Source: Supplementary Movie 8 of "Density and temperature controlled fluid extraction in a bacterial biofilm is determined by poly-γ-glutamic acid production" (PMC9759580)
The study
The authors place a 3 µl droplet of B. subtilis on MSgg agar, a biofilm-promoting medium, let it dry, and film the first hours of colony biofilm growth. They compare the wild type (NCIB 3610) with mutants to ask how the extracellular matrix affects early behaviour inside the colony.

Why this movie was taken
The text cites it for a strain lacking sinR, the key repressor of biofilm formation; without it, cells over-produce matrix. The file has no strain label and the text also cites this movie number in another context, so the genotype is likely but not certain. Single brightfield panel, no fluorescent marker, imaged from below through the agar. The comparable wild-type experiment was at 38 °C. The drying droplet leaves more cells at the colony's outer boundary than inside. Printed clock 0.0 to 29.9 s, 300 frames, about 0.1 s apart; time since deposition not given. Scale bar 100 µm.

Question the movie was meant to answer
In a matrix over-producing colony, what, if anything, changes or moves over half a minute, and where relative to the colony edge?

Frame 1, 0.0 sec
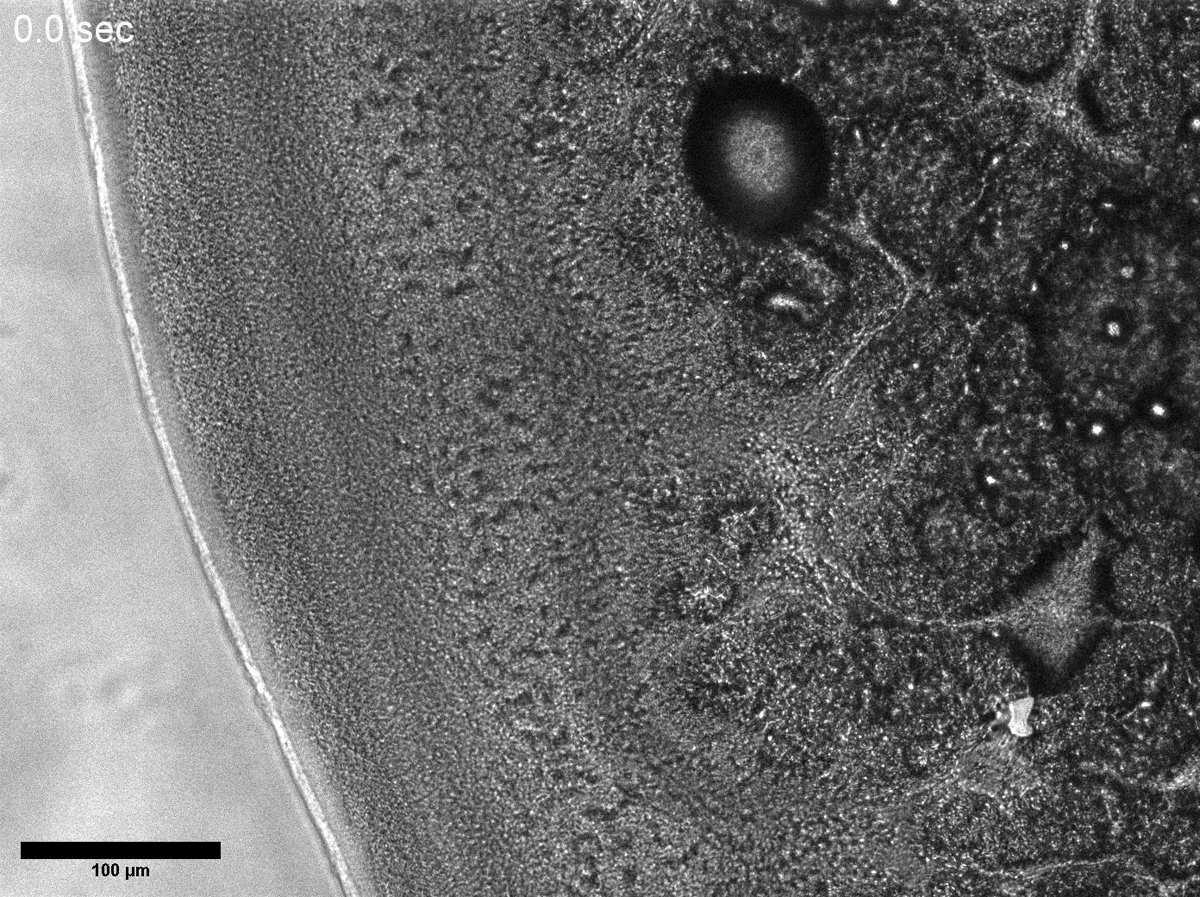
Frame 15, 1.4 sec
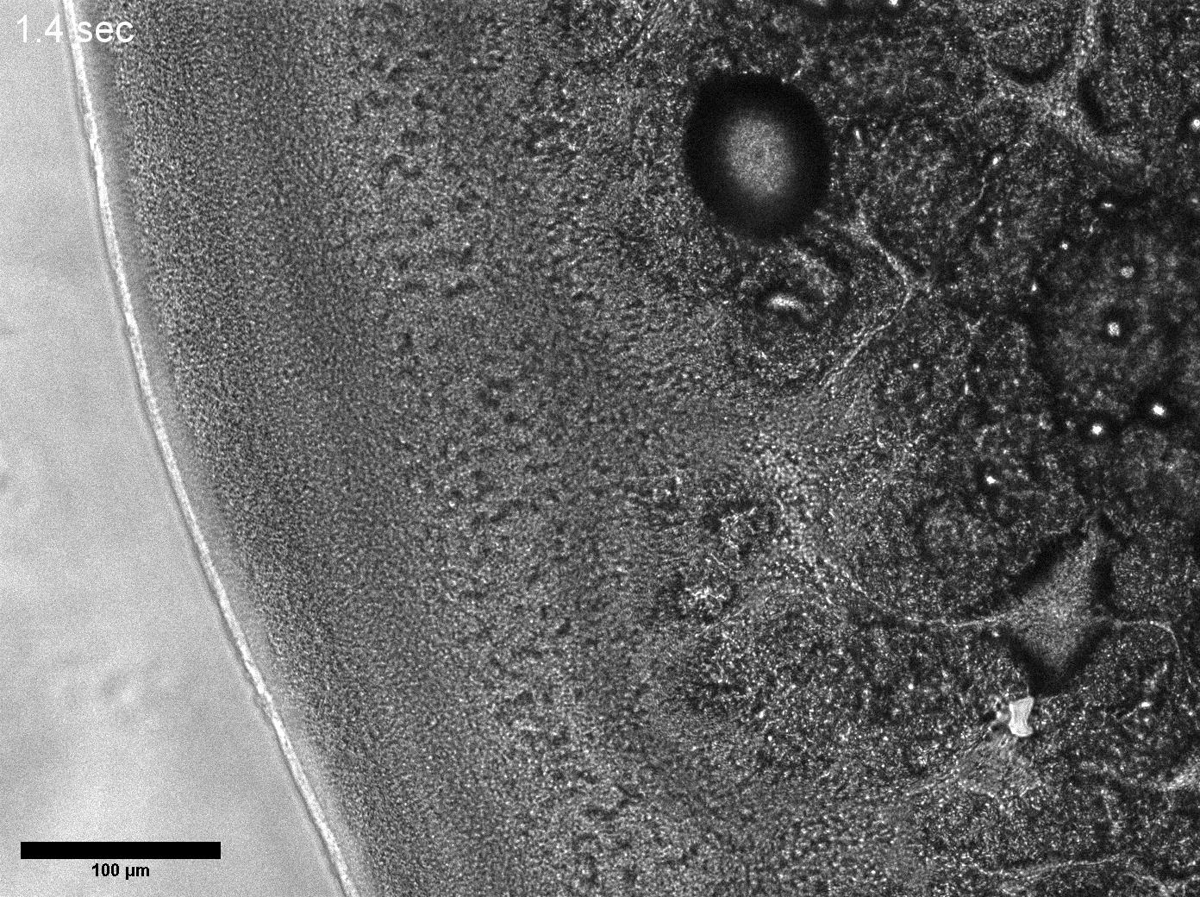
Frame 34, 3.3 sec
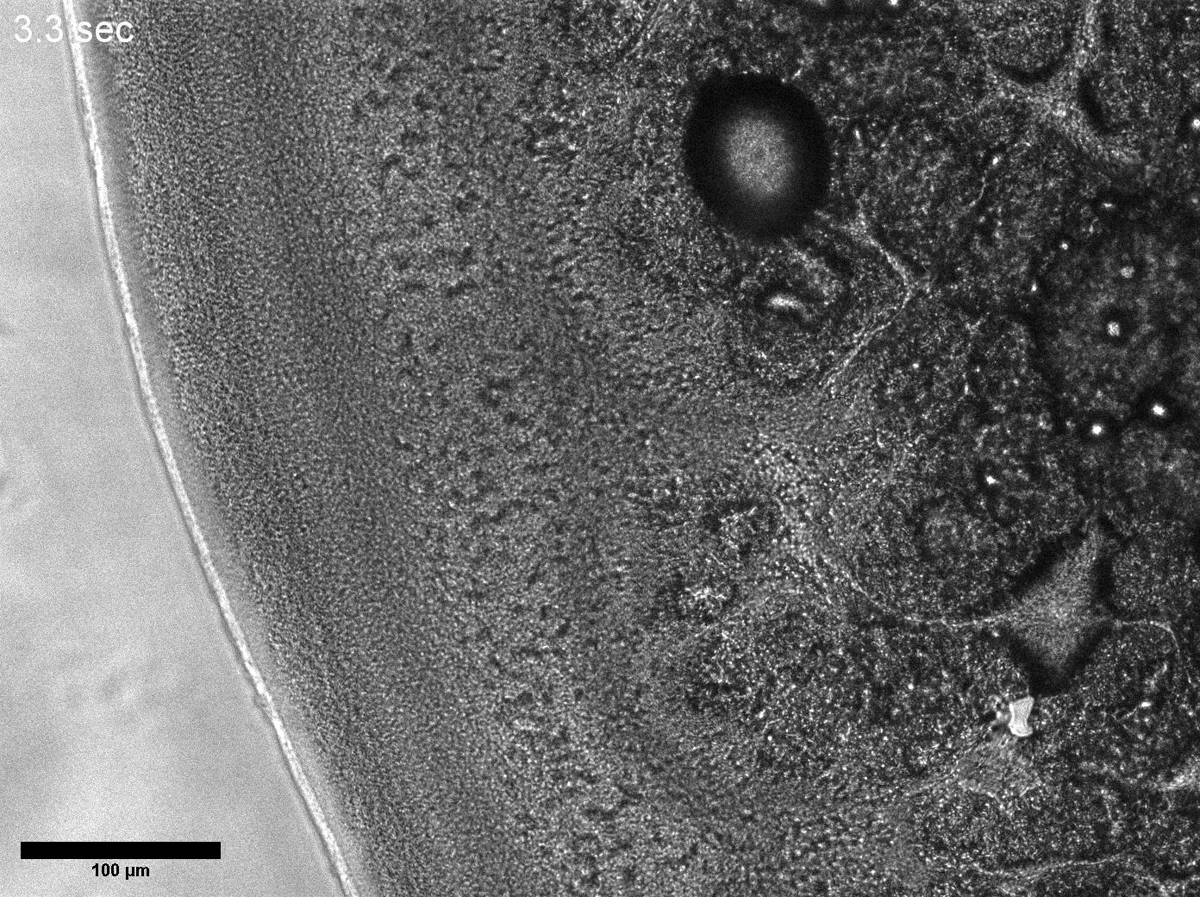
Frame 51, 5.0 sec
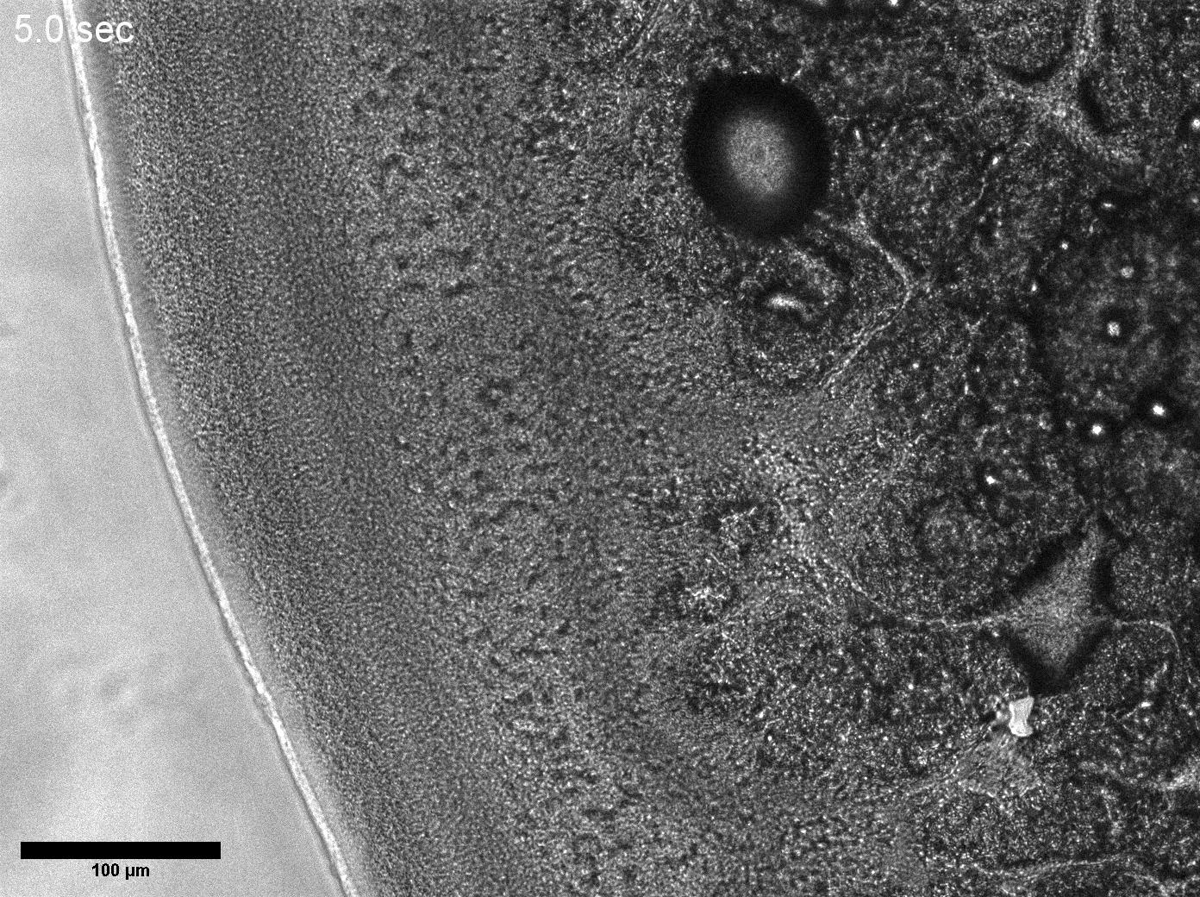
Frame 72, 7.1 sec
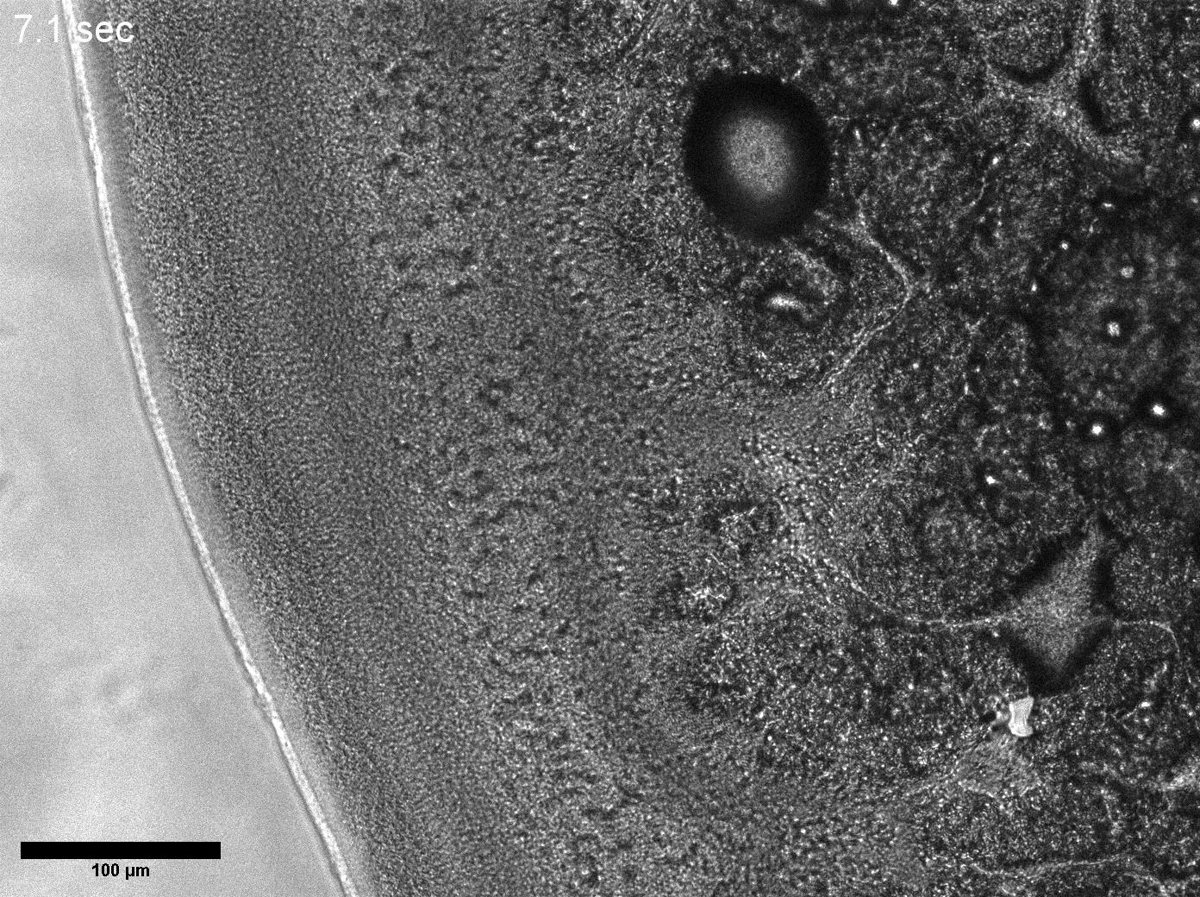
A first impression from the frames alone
The rim creeps along the edge as a one-way sheared stream between a slow boundary and slow patches. Measured in the notes: cells 40 to 80 µm inside the edge move at 0.15 to 0.2 µm/s in one sense, carried about 5 µm in 30 s, and slower on both sides. Inference: a maximum inside the band looks like flow between two partly pinned margins. This fits a pressure or surface-tension gradient acting along the rim, or a weak handed flagellar drive, better than a pull from the edge itself. Simple radial growth predicts outward motion, not a sideways stream several times faster. A slow handed current in a probable matrix over-producer would be unexpected. Only one stretch of margin was filmed, so handedness is unknown.

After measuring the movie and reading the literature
Slow sideways drift at a Bacillus biofilm's edge
In one filmed stretch of one Bacillus colony, cells in the rim are carried slowly and mostly one way along the edge for half a minute; the flow appears joined to gaps in the colony interior, but its cause and the strain shown remain uncertain.

What drives this motion is untested: no tracers, pressure data, replicate or motility mutant were available, and the stream appeared in 0 of 2 other movies fast enough to show it, one of which barely frames an edge. Everything below rests on one field of one colony.

A dried drop of Bacillus subtilis makes a colony whose rim takes up water from the agar. The first reader saw cells in that rim creeping sideways and proposed a sheared stream between two pinned margins.

The stream is real. At 40-70 um inside the edge about 46 of 53 windows move the same way, with medians of 0.17-0.18 um/s, against 0.03 at 10-20 um and 0.033 at 180-220 um. Three of three time segments agree, and interior objects move at most 0.22 px in 30 s, so it is not stage drift. A space-time plot shows the slant directly.

The description needs narrowing. The mobile sheet is wider than 90 um. The stream is not uniform: it is 0.15-0.23 um/s over the upper part of the margin and nearly zero at the bottom. On the velocity map it looks continuous with flow from two of three gaps between immobile clumps, although most gap windows are slow. An outward component appears in 47 of 47 band medians, and the edge line shifts 0.04 um/s. Bare agar, however, shows an outward shift of similar size, so this part is insecure.

I favour passive, pressure-driven outflow bent along the rim, at about even odds. The flux budget does not close. Fast wild-type swirling is absent (0.34 against 4.07 um/s), but the persistence ratio does not separate passive from active motion. Known flagellar edge currents are about 150 times faster. A coherent growing mass, or surface tension and evaporation, remain possible.

The paper does not describe the stream; it reports an inward front and inward beads. Its supplement plots a slow, mostly one-way motB field near 0.1 um/s, the nearest known result. The supplement also calls the sinR time-lapse S9, so the strain here is uncertain and nothing about matrix should be concluded.

Passive osmotic transport and edge currents are known. What is left is a localised slow edge stream apparently linked to interior gaps. Beads, a whole-perimeter map and labelled motility mutants would decide it.

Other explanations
1. Stage or sample drift: <2%. Interior fixed to <=0.22 px and speed depends on distance from the edge. Optical change or agar deformation could contribute to the OUTWARD part only; agar's vertical shift of 0.17 um cannot give a 5-6 um stream.
2. Weak handed flagellar drive: about 12%. For: dense colonies including B. subtilis can drive edge currents (PMC6470179). Against: about 150 times slower than that ~30 um/s; no resolved swimming; fades along the same margin; joined to gap flow. Untested without a motility mutant.
3. Growth pressure in a soft, coherent cell mass: about 20%. For: edge line shifts 2.4 um/min; the sinR time-lapse edge moves about 0.7 px/min, about 1.6 um/min if the Supp. Fig. 6 bar applies (my estimate). Against: sideways speed is 4-5 times the edge speed. Overlaps the main account.
4. Surface-tension or evaporation-driven flow: about 16%. Untested.
Separate from these, the STRAIN may be wrong: SI Supp. Fig. 6 assigns the sinR time-lapse to 'Movie S9', which Movie 9 matches. SI Supp. Figs 2-3 plot a slow, mostly one-way motB field near 0.1 um/s, close to Movie 8's mean of 0.11. For sinR: main-text citation and a clumpy interior with gaps, as in Movie 9. Unresolved. If it is motB, rival 2 falls and the matrix context goes with it.

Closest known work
NEAREST, opened: PMC9759580 (source). Same system, and a slow one-way motB drift of the same speed is plotted. Left over: the localised peak 40-70 um inside an edge, fading along it, and its apparent link to interior gaps.
PMC6470179 (opened by passages): motile rings in P. mirabilis, E. coli and pre-swarm B. subtilis colonies drive along-edge flow at ~30 um/s, inner ring ~20-40 um wide. Same: edge current peaking inside the margin. Differs: fast, flagellar, chiral, colony-wide.
PMC12632270 (opened by passages): 'swashing', flagella-independent osmotic flow carrying E. coli and Salmonella outwards. Same: passive osmotic drive as a proposal. Differs: species, radial, larger scale.
PMC4613199 (opened by passages): bead PIV of fluid film on a B. subtilis swarm. Differs: swarm, surfactant film.
PMC12568390 (abstract only): M. smegmatis protrusions with a free-flowing central channel.

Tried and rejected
First edge fit failed (residual 59 px); refitted (1.4 px), and quoted profiles use the refit except the flux budget, which used the refit with lag-0.3-s vectors and does not close. Stage drift rejected. Colony-wide handed current not supported: one margin, fading at its lower end. Net-to-instantaneous speed ratio does not discriminate (0.42 against 0.39). Pixel-matching Supp. Fig. 2 to Movie 8 was not possible (figure files absent from the sandbox). Movie 9 cannot resolve this motion at 3-min intervals. Earlier wording that the outward drift was securely shown has been withdrawn.

